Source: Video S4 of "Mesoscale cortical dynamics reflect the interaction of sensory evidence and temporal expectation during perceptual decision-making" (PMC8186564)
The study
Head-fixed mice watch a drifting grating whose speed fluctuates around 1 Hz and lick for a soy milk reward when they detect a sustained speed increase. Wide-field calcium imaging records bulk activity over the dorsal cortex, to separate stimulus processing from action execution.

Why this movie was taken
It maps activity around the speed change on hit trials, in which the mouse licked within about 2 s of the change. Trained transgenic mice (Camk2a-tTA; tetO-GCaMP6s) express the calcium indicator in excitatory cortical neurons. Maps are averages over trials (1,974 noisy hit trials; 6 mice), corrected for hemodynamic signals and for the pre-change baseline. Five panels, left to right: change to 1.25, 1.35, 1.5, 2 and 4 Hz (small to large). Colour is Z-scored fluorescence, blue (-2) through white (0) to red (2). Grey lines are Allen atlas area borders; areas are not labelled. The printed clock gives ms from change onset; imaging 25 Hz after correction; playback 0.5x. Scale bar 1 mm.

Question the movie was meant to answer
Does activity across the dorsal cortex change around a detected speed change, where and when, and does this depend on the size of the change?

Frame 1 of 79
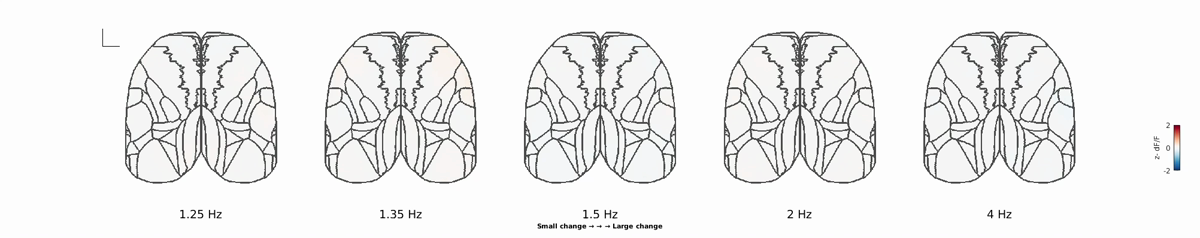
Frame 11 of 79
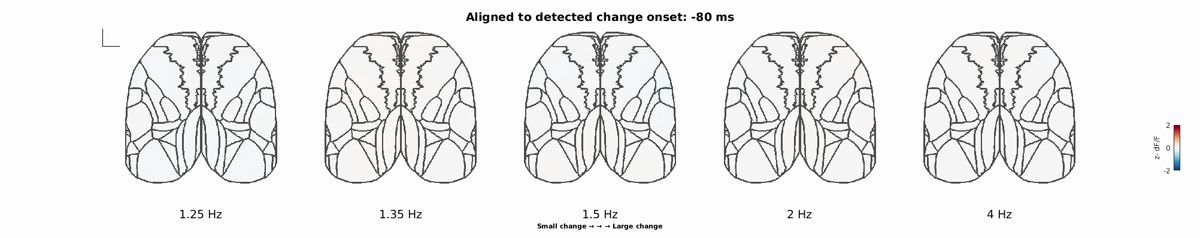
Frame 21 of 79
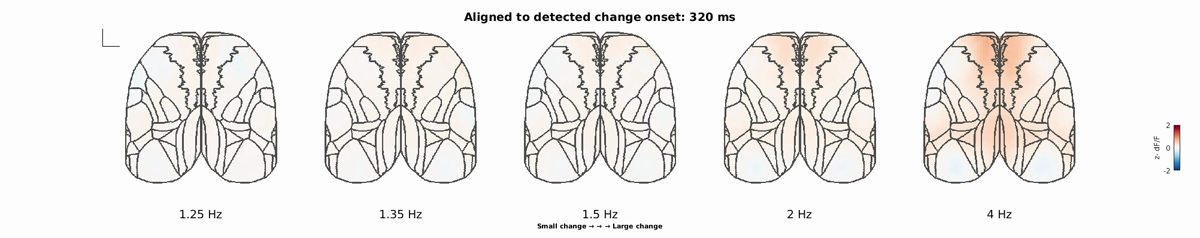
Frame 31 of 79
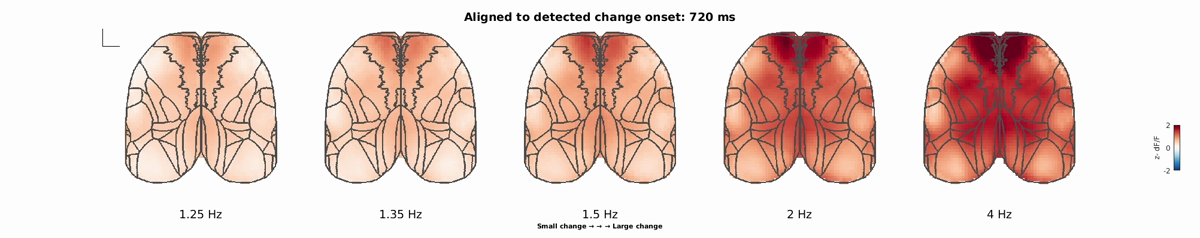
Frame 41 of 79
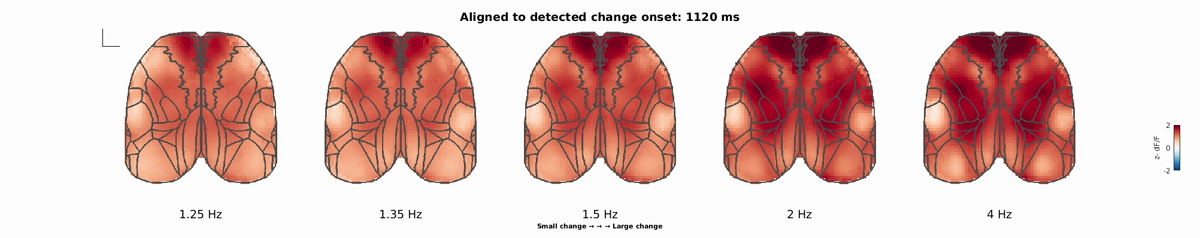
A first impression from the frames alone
Primary visual cortex dips while higher visual and medial frontal cortex rise after a large speed increase. Seen: from about 160 ms the centre of primary visual cortex falls slightly below baseline in both hemispheres at 4 Hz, less and later at 2 Hz. Around it, and in medial frontal and retrosplenial cortex, the signal is already positive at 200-320 ms. The dip is local, not area-wide, and reverses by about 440 ms. Established: GCaMP6s in excitatory cells reports pooled activity, so a fall means net less activity than under the roughly 1 Hz baseline grating. Inference: the fastest detections begin with a decrease in the main visual input area, so downstream areas may read a sparse subset of fast-preferring cells, a decrease, or a route that bypasses central primary visual cortex. The local shape suggests the retinotopic site of the stimulus. Residual hemodynamic error is unlikely to be this early and local but is not excluded.

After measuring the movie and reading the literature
Visual cortex dips briefly when grating speeds up
When the moving stripes suddenly speed up, a patch of primary visual cortex becomes slightly less active for about a fifth of a second while areas around it and at the front become more active, much as the paper itself reports.

Untested first: cause and stimulus site are inferred, because no retinotopy, 405 nm channel, V1 single-cell data or per-mouse change-step data are available.

When the grating jumps from about 1 to 4 Hz, a central spot in V1 dims in 2 of 2 hemispheres: -0.08 Z at 160 ms, -0.15 at 280 ms, zero at 400 ms. At 2 Hz it reaches -0.11; none of 3 weaker changes shows a reliable bilateral fall. Over the same time lateral higher visual, retrosplenial and medial frontal cortex rise to +0.23, +0.43 and +0.56 at 320 ms. A one-sided -0.10 at 1.35 Hz shows how large noise can be, so bilateral agreement carries the claim. The first reader saw it correctly.

The same V1 place falls after fast pulses and rises after slow ones. It falls in 3 of 3 opened movies testing speed increases, although the stationary half of one repeats another's data; the running variant is a separate set. Trained single-mouse traces dip in the supplement, and the dip survives movement regression for baseline samples. A sign that follows the stimulus points to sensory tuning: pooled V1 favours slow drift, anterior areas fast drift. Two-photon work finds AL, RL and AM preferring higher speeds than V1.

Evidence is not all one way. In naive mice the local regression spot is negative, but the area-mean response to fast samples drifts up with discordant mice. Retrosplenial cortex falls slightly with speed in trained mice, so its rise on hits is more likely action-related. The paper's change-step regression shows no clear V1 spot at 0.16 s, but blue spots from 0.40 to 1.96 s. Thus the apparent recovery by 440 ms may be movement-related activity covering a lasting decrease; this is inferred. Hemodynamics are unlikely but not excluded.

The larger idea, that detection begins with a V1 decrease or bypasses V1, is untested. The 4 Hz miss trace in V1 also lies below zero, but its bands are wide.

The source paper states a modest V1 reduction with higher visual and motor activation after the change, and gives the same tuning explanation; Figs 4H and 5 plot it. Raw traces nearly hide it. What remains is its raw timing and local shape. The finding is real, ordinary and already explained by its authors.

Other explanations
(1) Residual hemodynamic signal, about 0.06. For: uncorrected channel not shown. Against: V1 half-response 0.15 s, usually too fast for blood flow (established knowledge); sign inverts with the stimulus. 
(2) Movement or arousal suppression, about 0.04. For: fast samples slightly reduce face movement. Against: bilateral local spot; S9B and S9E, viewed, keep the V1 dip after movement regression. That test is for baseline samples, not for the change step. 
(3) Averaging or display artefact or chance, about 0.05. For: one-sided -0.10 at 1.35 Hz. Against: bilateral, graded, repeated. 
(4) Within the sensory account, active inhibition or altered adaptation instead of lower tuned drive: not separable by bulk excitatory imaging. 
(5) First reader's idea that downstream areas use a sparse fast-preferring subset, read a decrease or bypass central V1: untested, not supported or excluded. The dip is not shown to be linked to detection: the 4 Hz miss V1 trace also lies below zero, but with wide bands that do not establish it (S5D).

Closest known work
PMC8186564 (opened; source and nearest): same areas, same signs, same explanation, the same data after regression. Left over: the raw local dip at 160-360 ms in hit maps and its sub-area shape. PMC11499283 (opened, passages): same kind of task with Neuropixels; early visual areas answer fast pulses first and briefly; its methods flip the sign of units that decrease; I did not find a net V1 sign. PMC9170684 (opened, passages): AL, RL and AM neurons prefer higher speeds than V1; passive two-photon, noise stimuli. PMC7477338 (opened, passages): mouse V1 more responsive at low temporal frequency than dLGN; anaesthetised. Andermann 2011 and Marshel 2011, cited by the authors, not opened (PMC3248795 unavailable).

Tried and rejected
Nearest-colour inversion near zero was unreliable and replaced by a red-minus-blue scale with outlines masked. Trained mmc7 V1 saturates at the colour-bar end (-0.05), so its depth and exact peak are unusable. Lick-aligned mmc6: from -840 to -360 ms V1 at 4 Hz falls from 0.00 to -0.09 (left) and -0.06 (right) while frontal cortex rises from -0.18 to +0.15; no such fall in the 1.25-1.5 Hz panels, and at 2 Hz the left does not fall and the right only briefly. Treated as compatible, not as a repeat, because it was looked for after the fact and reaction time blurs it. My earlier statements that mmc9 was a separate test in both panels, and that naive mice settle independence from training, were too strong and are withdrawn.

